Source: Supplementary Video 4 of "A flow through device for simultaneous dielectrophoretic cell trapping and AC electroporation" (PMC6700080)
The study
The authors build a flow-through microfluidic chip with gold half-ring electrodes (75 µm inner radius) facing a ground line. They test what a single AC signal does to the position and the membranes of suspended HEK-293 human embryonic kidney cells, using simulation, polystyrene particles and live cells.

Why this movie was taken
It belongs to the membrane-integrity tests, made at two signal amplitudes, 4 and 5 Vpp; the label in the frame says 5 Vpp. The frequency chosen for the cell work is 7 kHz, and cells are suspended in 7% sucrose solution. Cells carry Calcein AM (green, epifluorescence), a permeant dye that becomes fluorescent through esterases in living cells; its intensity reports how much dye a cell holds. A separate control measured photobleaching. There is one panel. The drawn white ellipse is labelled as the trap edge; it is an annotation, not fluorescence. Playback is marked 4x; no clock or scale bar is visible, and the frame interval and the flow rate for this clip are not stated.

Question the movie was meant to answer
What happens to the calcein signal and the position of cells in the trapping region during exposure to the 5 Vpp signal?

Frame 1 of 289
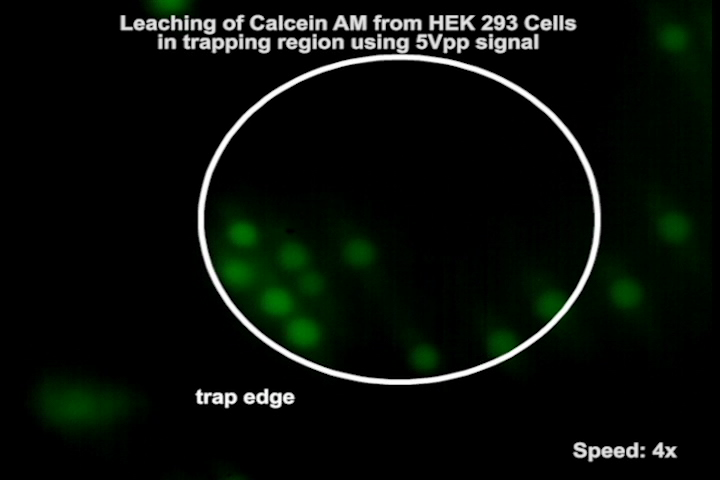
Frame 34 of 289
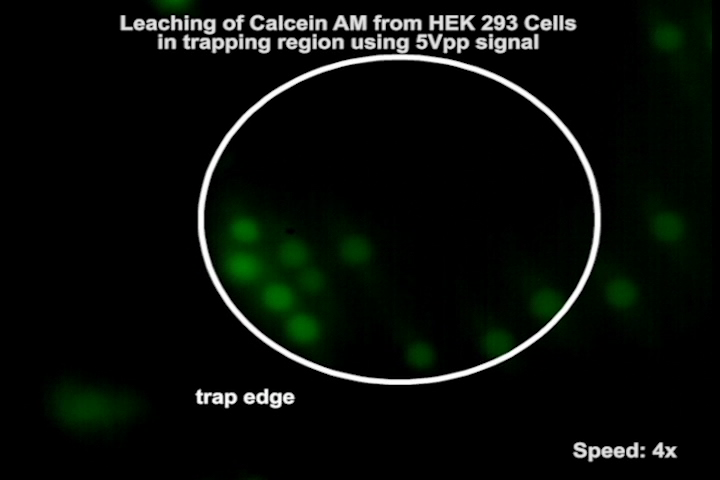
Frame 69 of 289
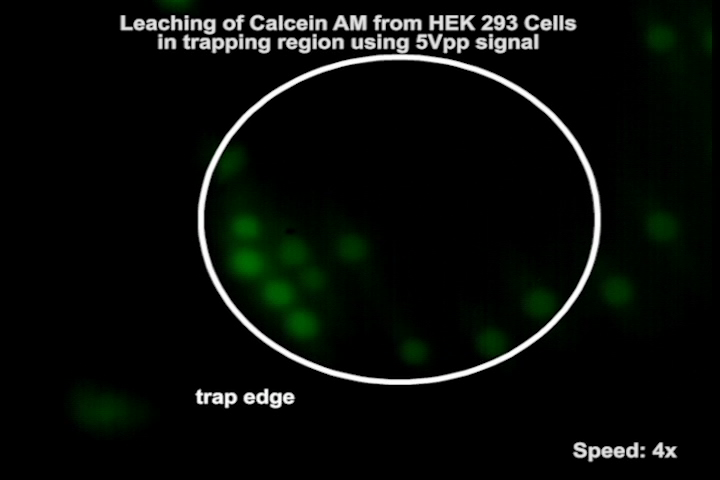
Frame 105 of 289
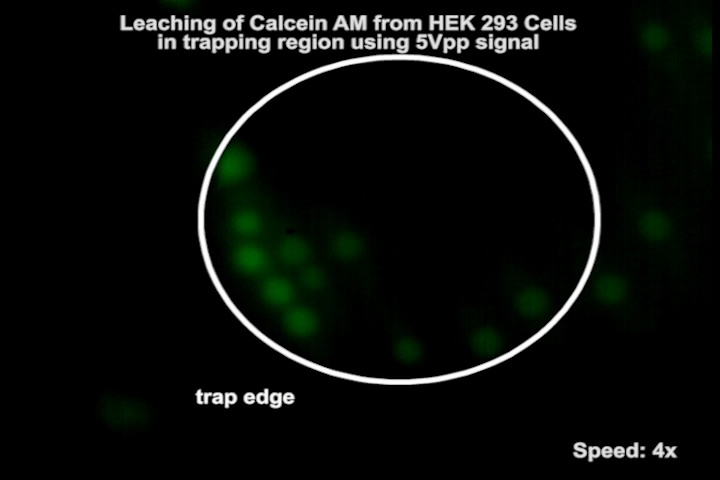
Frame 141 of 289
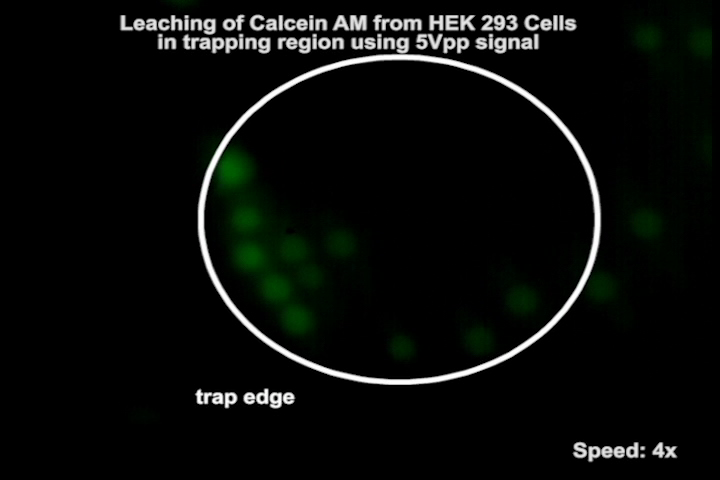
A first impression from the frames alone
Cells held at the electrode lose calcein signal no faster than cells outside the trap. Seen: signal falls smoothly on both sides of the edge, and earlier measurements in the notes give 46-50% left outside against 55-74% in the six clustered cells by frame 141. Leakage specific to the trap would predict the reverse. Inference: bleaching probably dominates, or the field also affects cells outside the drawn edge; uneven illumination, shading by gold or overlapping haze could protect the apparent cluster signal. The clip's title claims leaching, so this direct comparison matters.

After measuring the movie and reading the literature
Trapped cells dim no faster than untrapped cells
In one movie shown as proof that an electric trap makes cells leak a green dye, three cells still outside the trap dimmed as fast, on average, as nine cells inside it, so the clip by itself does not show leakage caused by the trap.

What cannot be settled comes first: no field-off recording at the same exposure is available, so the cause of dimming in this clip is untested. What can be measured is whether cells inside the trap dim faster than cells outside.

They do not, on average. Nine usable inside cells and three outside cells have mean net decay rates of 3.86 and 3.87 x10^-3 per frame over frames 1-141. One of nine inside cells exceeds every outside cell in net rate, two of nine in raw rate, and none of the five cluster cells does in either. By frame 141 the outside cells keep 47-50% of raw signal, the isolated inside cells 45-51% and the cluster 55-62%. The apparent advantage of the cluster shrinks after local background is removed and is no longer resolved (ratio 0.87, 0.69-1.10). "No faster" stands; "slower" does not.

Two of two outside cells that drift across the drawn edge do not speed up. This speaks to the drawn edge only, because they stay upstream of the strong-field zone in the paper's model. Artificial loss added to the cluster traces shows a twofold excess would have been seen, unless shading by gold hid it.

Several measurements lean the other way. The isolated inside cells are about 16% faster than the outside cells in net rate. C1, the only usable cell at the predicted field peak, is the fastest in the cluster. In Video 3 two of four inner cells fell faster than mouth cells over the first eleven frames, although later the mouth cells had lost as much or more. And the paper's own bleaching control loses only about 10% by 17 s, which, if the clip runs at 30 fps and the light was equal, is too slow to explain even the outside cells.

I still favour bleaching, at about 55%, because loss is shared on both sides of the edge and two bright objects near or beyond the opaque gold stayed bright. Their history is unknown. A leak across the whole view, field-independent loss, and a trap-specific leak hidden by shading remain open.

The device may well porate cells: the paper reports plasmid expression after AC treatment and none in controls. The nearest opened study, PMC9333130, saw threshold-like calcein loss in nDEP traps and none over minutes in aggregates. What is left as new is narrow: in this one clip, with three outside cells, compressed 8-bit pixels and a clipped background, untrapped cells dim like trapped ones, and I found no such comparison in the paper.

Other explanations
1. Field-driven leak over the whole view, including the mouth (about 20%). For: fits the slow published control; O1 and O3 lie near the arm tips, so they are not field-free. Against: the paper calls the change in membrane potential negligible outside the trapping region. Untested without a field-off clip.

2. Field-independent dye loss, for example in sucrose medium (about 10%). Would be uniform; untested.

3. Trap-specific leak hidden by haze or gold shading (about 12%). For: C2 shows that position at the edge biases the cluster; C1 is the fastest cluster cell; I7-I10 are about 16% faster than outside. Against: I7-I10 match the outside cells in raw fraction left at frame 141 (45-51 against 47-50%), away from the cluster haze; a twofold excess would be measurable if unshaded.

4. Global display or exposure drift (about 3%). Against: two blobs brighten while the 12 cells dim; annotation is constant.

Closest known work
Nearest opened: PMC9333130. Calcein-loaded Jurkat cells in nDEP traps; fluorescence loss only from a voltage threshold (5 V amplitude), attributed to electroporation near the electrode edge, and no dye leakage seen for up to 5 minutes in aggregates. Same dye and type of trap; differs in cells, medium, device and in using loss events, not decay rates.

PMC6700080 (source, opened): same clip, no inside/outside comparison found.

PMC4979028 (passages opened): nDEP positioning with poration shown by propidium iodide entry.

PMC7871415 (abstract only): bleaching as a general cause of falling signal.

What is left as new: only the inside/outside comparison in this clip. That bleaching can mimic dye loss is general knowledge. Seven searches found no reanalysis of this device.

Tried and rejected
A single black-level offset as the reason for the cluster difference: implied values 320, 97 and 50 disagree. Joint Gaussian fits in the cluster: unstable, 38-76% left. C2: dropped for early brightening. Automatic O1-O3 tracks failed at the white line; re-measured from waypoints.

Withdrawn from my first version: (a) that decay is flat across the predicted field peak. Of the 'near' cells only C1 (mean 60 um) is at the peak; C3 and C4 average 53-55 um, on its steep flank, and Fig 5b covers only the centre line. (b) That crossing the ellipse tests entry into strong field: O1 and O2 remain far upstream of the ring. (c) C1-C4 at 55-61 at frame 141: C2 was 70. (d) Video 3 as a clean repeat.

